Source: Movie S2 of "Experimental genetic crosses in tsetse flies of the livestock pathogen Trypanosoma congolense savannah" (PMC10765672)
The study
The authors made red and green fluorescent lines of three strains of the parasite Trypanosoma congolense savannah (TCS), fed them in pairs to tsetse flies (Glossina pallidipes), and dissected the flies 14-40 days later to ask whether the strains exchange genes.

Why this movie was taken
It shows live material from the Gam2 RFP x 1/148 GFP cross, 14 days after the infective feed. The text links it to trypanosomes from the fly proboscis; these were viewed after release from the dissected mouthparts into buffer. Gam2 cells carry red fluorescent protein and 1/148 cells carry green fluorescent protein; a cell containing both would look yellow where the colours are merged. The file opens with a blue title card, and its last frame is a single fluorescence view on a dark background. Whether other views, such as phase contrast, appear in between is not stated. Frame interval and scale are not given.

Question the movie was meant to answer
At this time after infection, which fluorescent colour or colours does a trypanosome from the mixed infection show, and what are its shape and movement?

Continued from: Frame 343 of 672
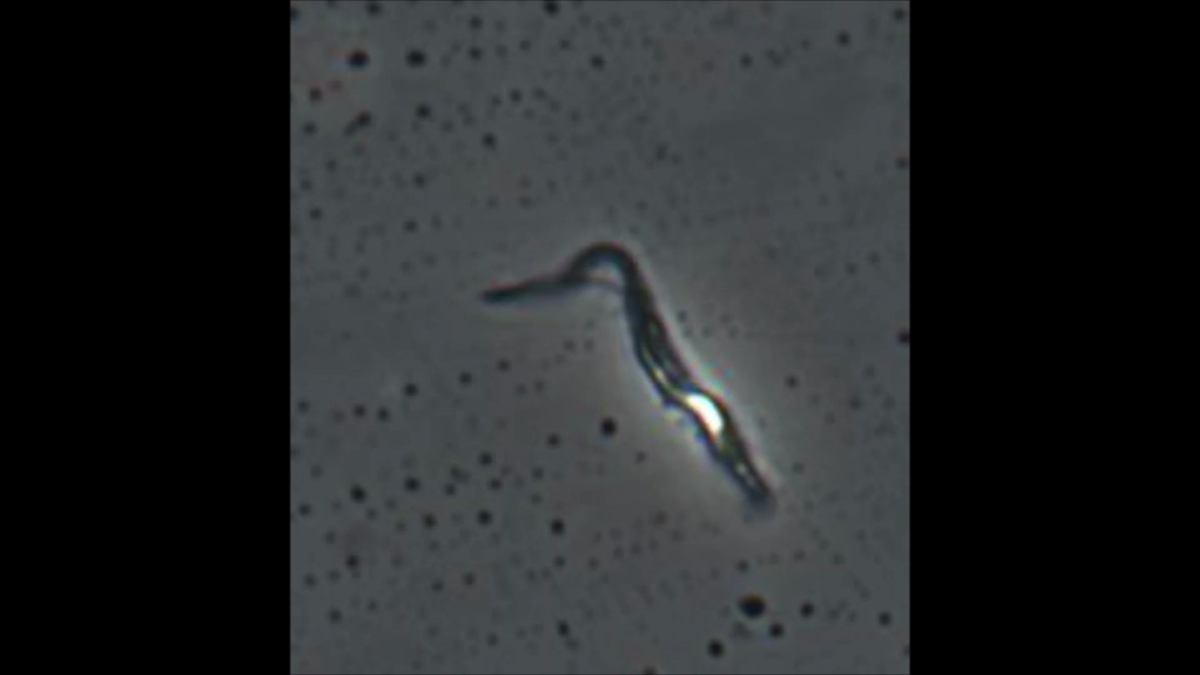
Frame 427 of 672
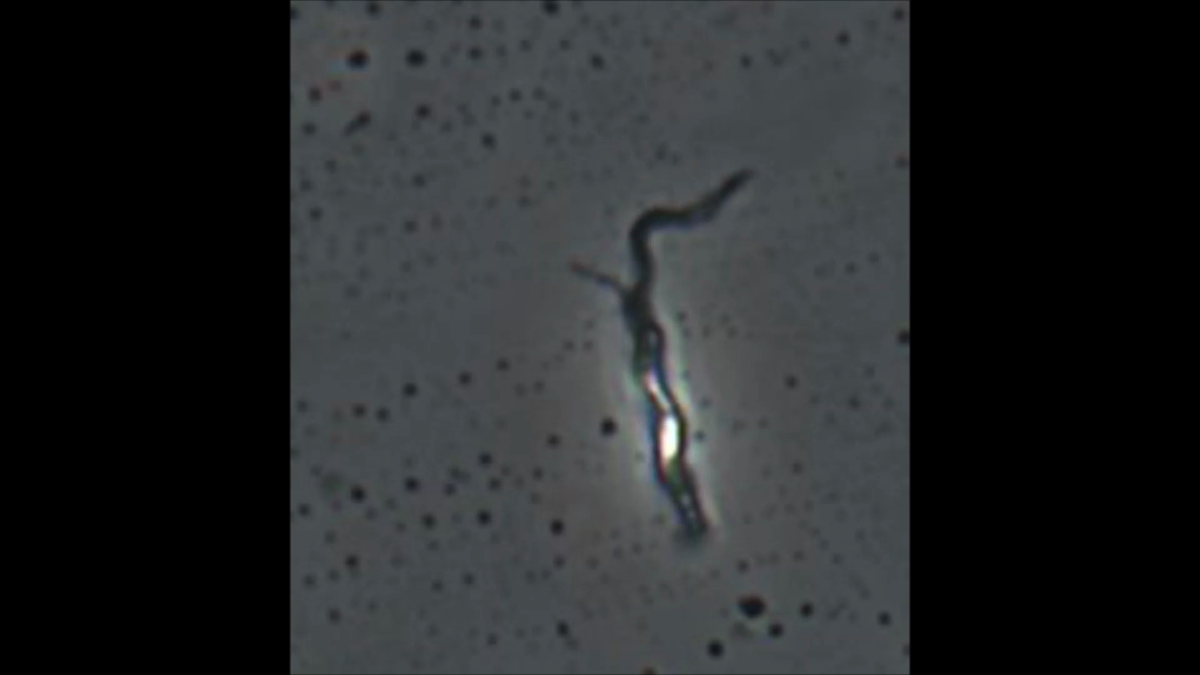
The trypanosome's slender end swings from one side of the body to the other, passing through tight S-shaped bends that put at least two opposing curves along it at once. That fits active waves from the attached flagellum, though their direction is still unresolved. The rear swings back, then out to its widest, then sweeps across the other way, all while the junction at the thread's base stays put. A swinging rear and front on either side of a fixed junction favour attachment there. From other work, *T. congolense* from the proventriculus sticks to glass by its flagellum, and when the grip lies at mid-flagellum the front tip can move again (PMC5957336).

The thread stays on one side of this junction, flexing only slightly while the main end reverses its bend. This strengthens the case for a separate free flagellar tip, beating weakly, passively bending or perhaps touching the glass.

Behind the junction, one strand looks shorter than the other and seems to end bluntly at the mid-body bend; later a second gap opens farther back. A short body lying along a longer one fits unequal lengthwise division, or two joined cells of different size, better than one flat cell. Parentage and fusion remain unresolved without RFP and GFP images.

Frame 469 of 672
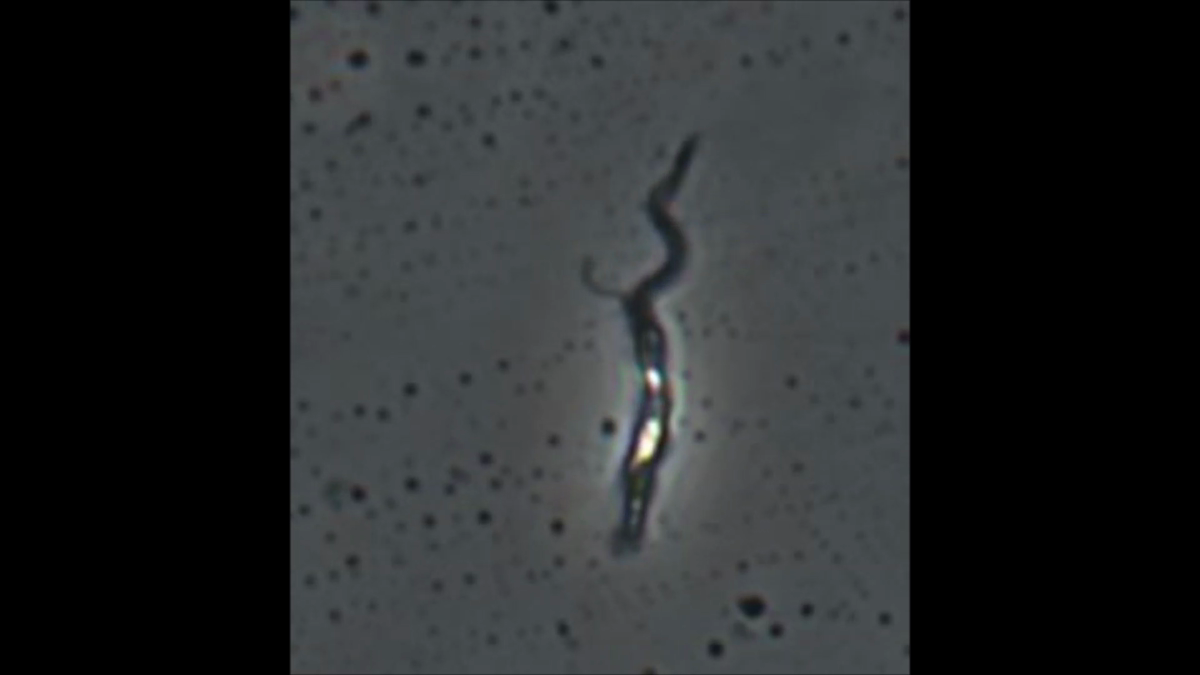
The trypanosome's slender end straightens, folds sharply sideways at the junction with the doubled body, holds nearly that hook through several sampled moments, then extends again with a fresh S-shaped wave. This could be a real pause in beating, or sampling at similar points of a fast beat. The thick rear makes its quickest swing just after the sharp fold, then drifts more slowly the same way, pivoting near the junction. It is probably being turned passively by the beating front, and still without net swimming.

The thread's tip straightens slightly while the main hook barely changes, and ends curled into its own hook. This argues against my suggestion that it is touching the glass and adds modest support for a separate free flagellum, though passive flexing remains possible.

The two gaps persist as the rear swings, with the strands meeting between them, as two apposed or partly twisted bodies might. Incomplete division and a joined pair remain equally possible, and RFP and GFP are still untested.

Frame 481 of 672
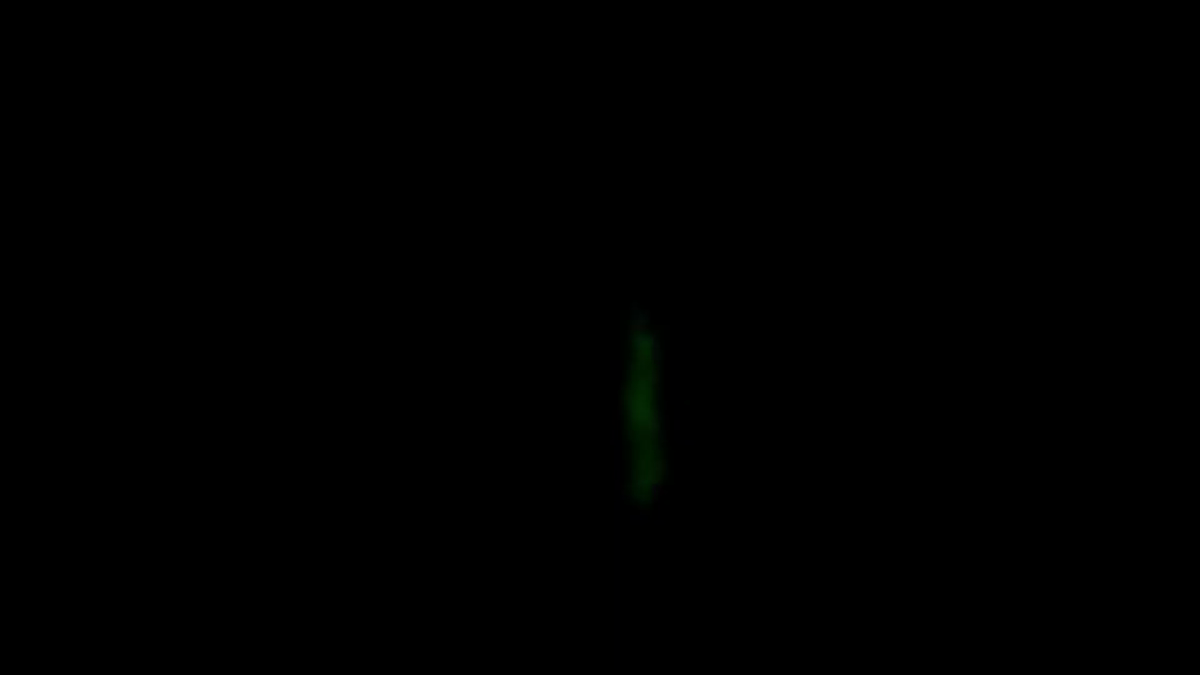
The parasite contains GFP, the reporter made by the 1/148 parent, so at least part of this body carries that strain's protein or gene. The view has switched to fluorescence, and the signal is a short, blurred rod. If the two views share position and scale, it matches much of the thick, doubled rear, and the slender beating end shows no clear signal.

That restriction could mean only one of two apposed bodies makes GFP, which would weaken the case for a cytoplasm shared throughout the structure. But the slender end may simply be too thin or fast-moving to register, particularly in such a dim image. The separate strands and gaps are not resolved here, so GFP cannot yet be assigned to one strand or both.

RFP is not evident, but this may be a GFP-only view, so its absence means little. Fusion, lengthwise division and a joined pair all remain possible until RFP is shown in the same region.

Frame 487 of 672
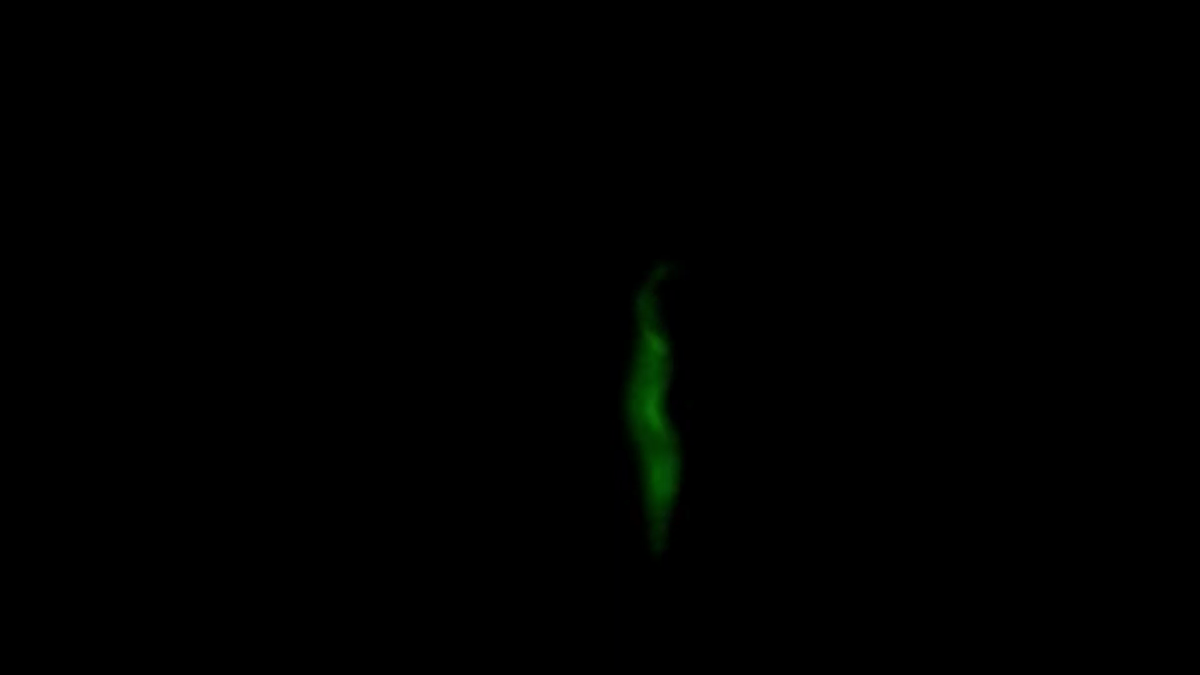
GFP extends through most of the parasite, from the tapered rear through the thick body and faintly into the slender, probably anterior end, whose tip curves to one side. This corrects my suggestion that GFP might be confined to the rear: the slender end was probably just too dim to register. The signal more than doubles in one step between successive images, which is almost certainly a change of exposure, since new GFP would take far longer to accumulate.

The signal is dimmest where the body is thin and strongest in the thick region, as expected if GFP is free in the cytoplasm. A brighter oblique patch at the junction with the slender end could mark overlapping bodies, a fold or simply greater thickness. The gaps between strands are not resolved, so GFP could fill one broad cell or two apposed ones.

The gentle S-shape fits continued beating, although two frames cannot show its rhythm. The side thread is not distinct, perhaps because a free flagellum holds little cytoplasm. RFP is still not evident, leaving parentage and fusion unresolved.

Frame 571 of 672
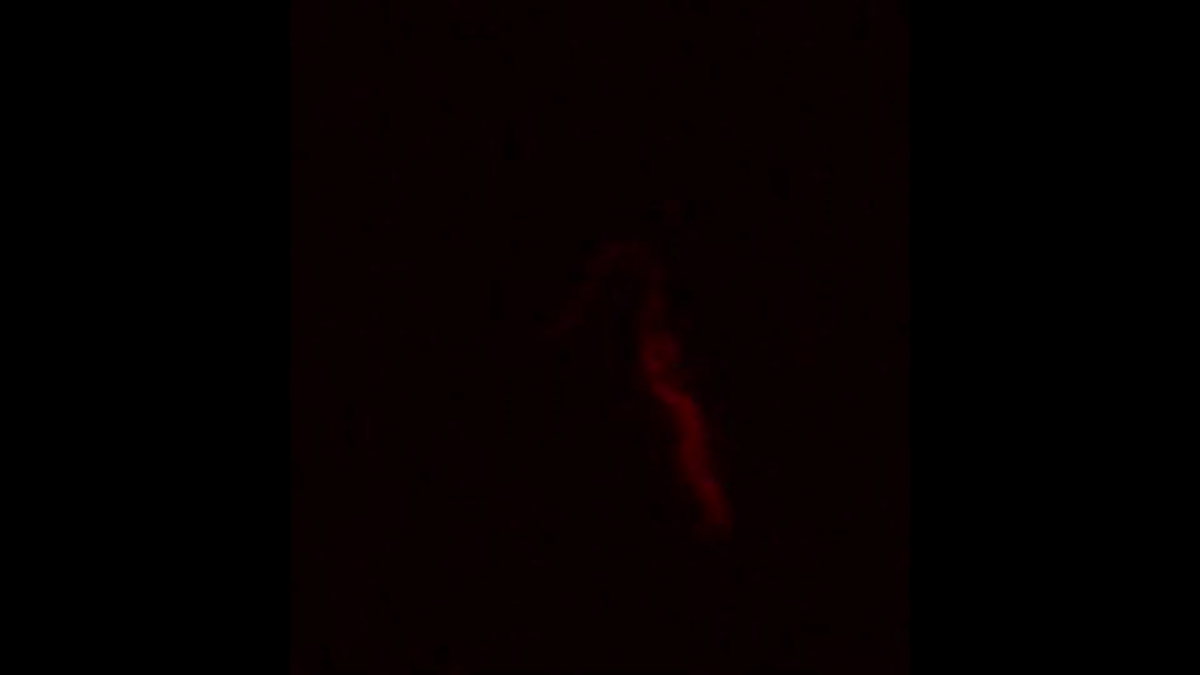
The parasite now shows signal for both reporters: after GFP, the RFP view reveals a body in nearly the same place and pose, from the rear to the slender, hooked front end. That supports GFP and RFP in one structure, and so exchange between Gam2 and 1/148, but the views are sequential. GFP spilling into the RFP view could also contribute.

RFP is dim, but it fills the rear about as broadly as GFP did in its sharper images, so the rear is not obviously split into a GFP strand and an RFP strand. In front of the mid-body kink, RFP first parts into two short limbs, then forms a small ring. This could be the space between two bodies, a looped or twisted body, or an organelle excluding RFP.

Before the switch, the slender end reversed its bend and the thick body kinked sharply, so the parasite was still beating in place. GFP clearly reached the slender end, supporting a cytoplasmic reporter, and a faint GFP thread showed briefly at the junction, where the side thread lay. The blurring then sharpening of GFP probably reflects focus, and its stepwise brightening reflects exposure, not changing expression.

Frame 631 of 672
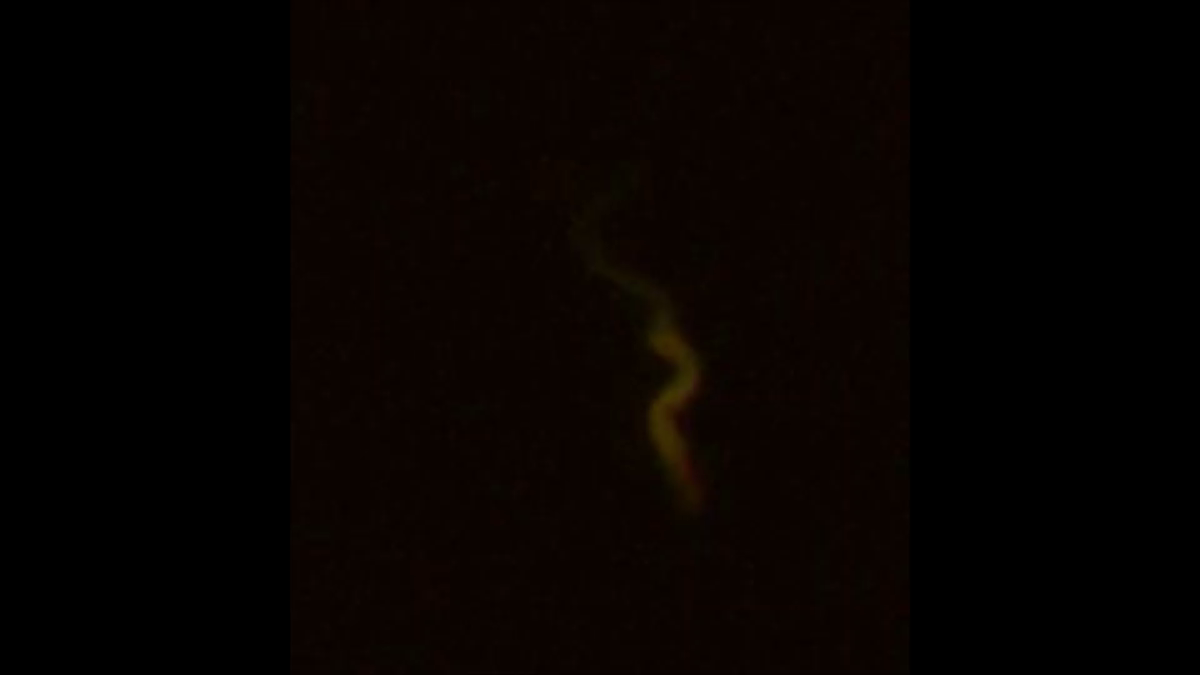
Both reporters now occupy the same beating body: a combined view shows GFP and RFP overlapping from the thick rear into the faint slender end. Because this pose changes quickly, such close overlap suggests nearly simultaneous imaging and strengthens the case for shared cytoplasm or a hybrid carrying both genes. Spillover between channels is not excluded. An RFP-rich fringe along one side of the rear could be a second body, or slight misalignment as the cell moves.

Before this, the RFP view sharpens: the ring gives way to an elongated gap with RFP on both sides. One limb runs the length of the cell; the other is shorter, blunt at the front, and joins the first at the bend. The gap is therefore probably the space between two bodies, a short one along a longer one, although an organelle excluding RFP remains possible. Since both limbs contain RFP, the shorter one is unlikely to be a GFP-only parental cell.

The mid-body first kinks into an S, then the rear swings sharply sideways, straightens, and swings out again, while the slender end mostly stays hooked. In the combined view that end is extended and the mid-body kinked, still without clear swimming. Fusion and division of a hybrid remain indistinguishable.

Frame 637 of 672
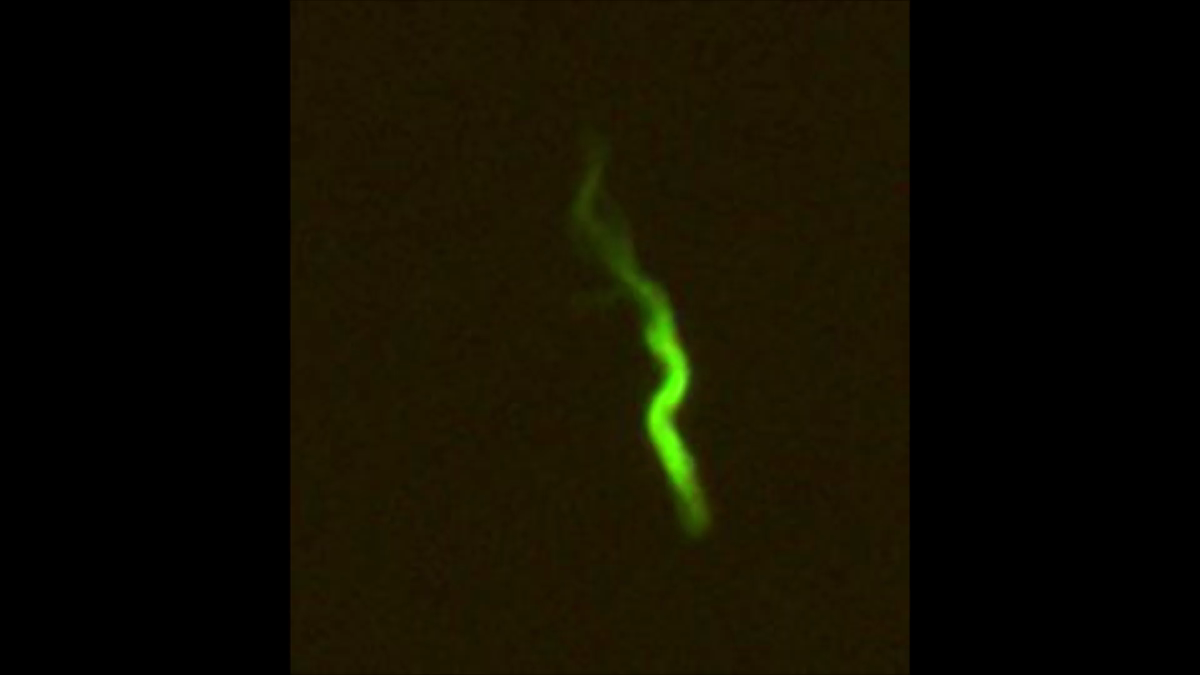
Both reporters are visible from the thick body into the slender end. GFP now looks much the stronger, with RFP about a third as bright, slightly more at the rear tip. The balance has tipped nearly fourfold toward GFP since the previous, near-equal image, while the cell's pose barely changed and the background shifted too. It therefore reflects how the two channels were exposed, not how much of each protein the cell holds, and neither image can be used to compare the amounts. The RFP-rich rear fringe has gone, favouring misalignment during movement over a second body.

The slender end straightens toward the body axis with its tip extended, while the mid-body kink barely changes, so beating again acts mainly at the front. A faint GFP thread leaves the junction sideways, where the side thread lay earlier, consistent with a second flagellum containing a little cytoplasmic GFP. Fusion and division of a hybrid remain open, and spillover of GFP into the RFP channel could add to the overlap.

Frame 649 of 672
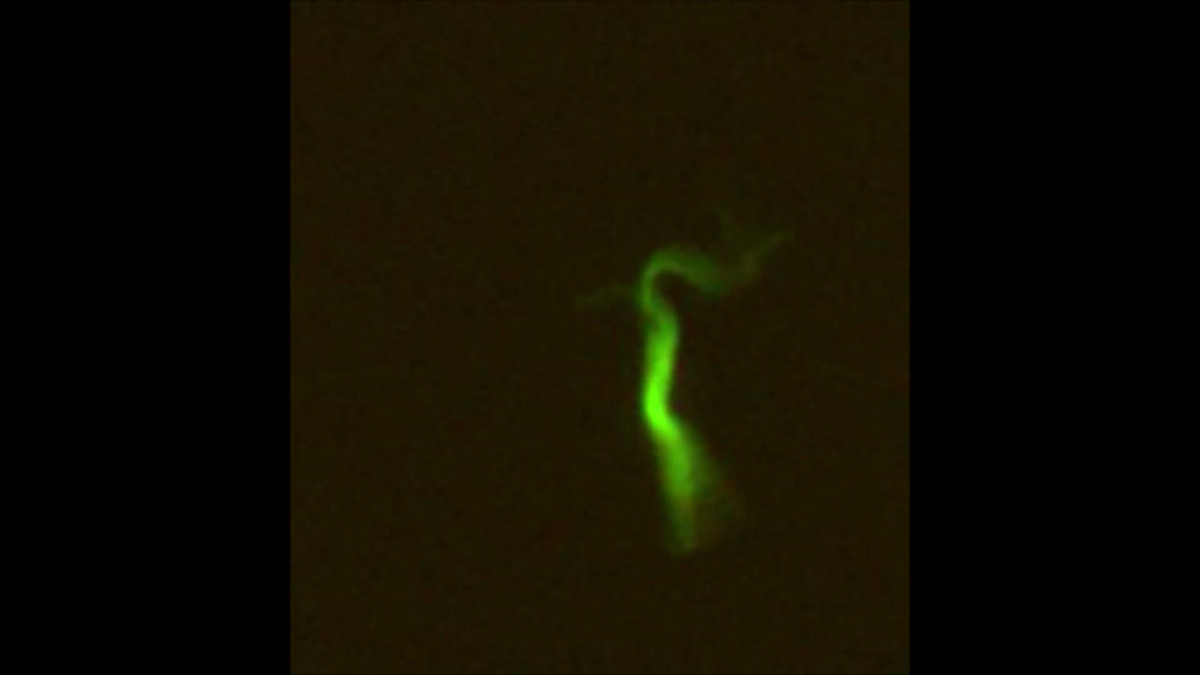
The parasite keeps beating in place, throwing its slender front end from one side of the body to the other. A shallow S-bend there tightens into a sharp hook at the junction with the thick region, while the mid-body kink relaxes more gradually, so the strongest bending is still at the front.

As the hook forms, the rear broadens into a faint fan. Most likely it swung during the exposure, in step with the front, as it did after the earlier sharp fold. Two rear ends briefly splaying apart would look similar, so the fan does not prove a second body.

The side thread stays put, carrying faint GFP, while the main end sweeps away from it, again favouring a separate free flagellum.

RFP follows the same path as GFP from the rear into the hook, at a nearly constant share along the thick body, as expected if both proteins fill it. The RFP share rises toward the rear tip and the fan's outer edge, where fast movement could misalign the channels. Uniform overlap strengthens the case for both proteins in one structure, although spillover of GFP could also give a constant share, and fusion and division of a hybrid remain open.

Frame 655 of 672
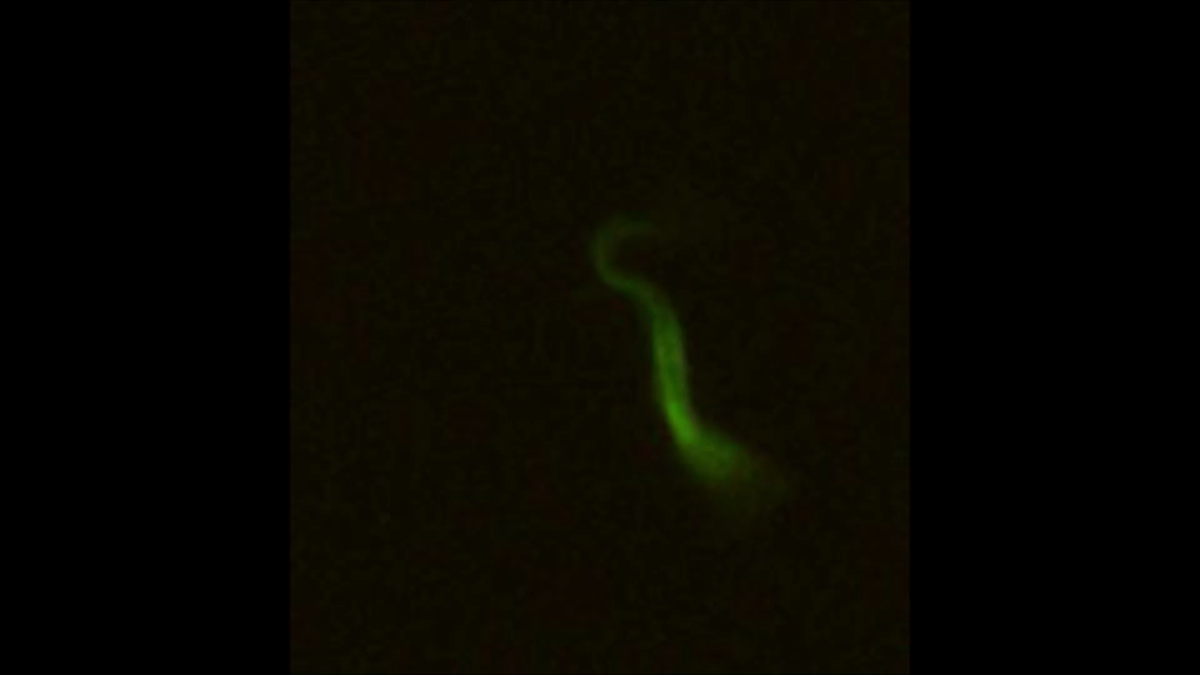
The parasite is still beating. Its slender front end has swept across the body axis and curled into an open hook, while its rear has swung sharply outward and blurred. The rear now lies on the side the earlier fan spread toward, so that fan was most likely a swing caught during exposure, not two rear ends splaying apart. The thick body now follows one continuous S-curve with the hook, so here bending involves the whole cell, not just the front. With only two sampled moments, wave direction stays unresolved.

RFP in the thick body traces two clear margins with a dimmer line between them, and GFP shows the same pair more faintly. That recalls the paired strands seen earlier, and fits apposed bodies or lengthwise division, though an organelle or a fold could also exclude the proteins. Because both margins carry both reporters, two parental cells lying side by side, one with each colour, become unlikely. The deeper gap in RFP also argues that this signal is not simply GFP spilling over.

Cell and background drop together by about half in one step, so this is reduced exposure, not GFP being lost. The side thread is no longer distinguishable.

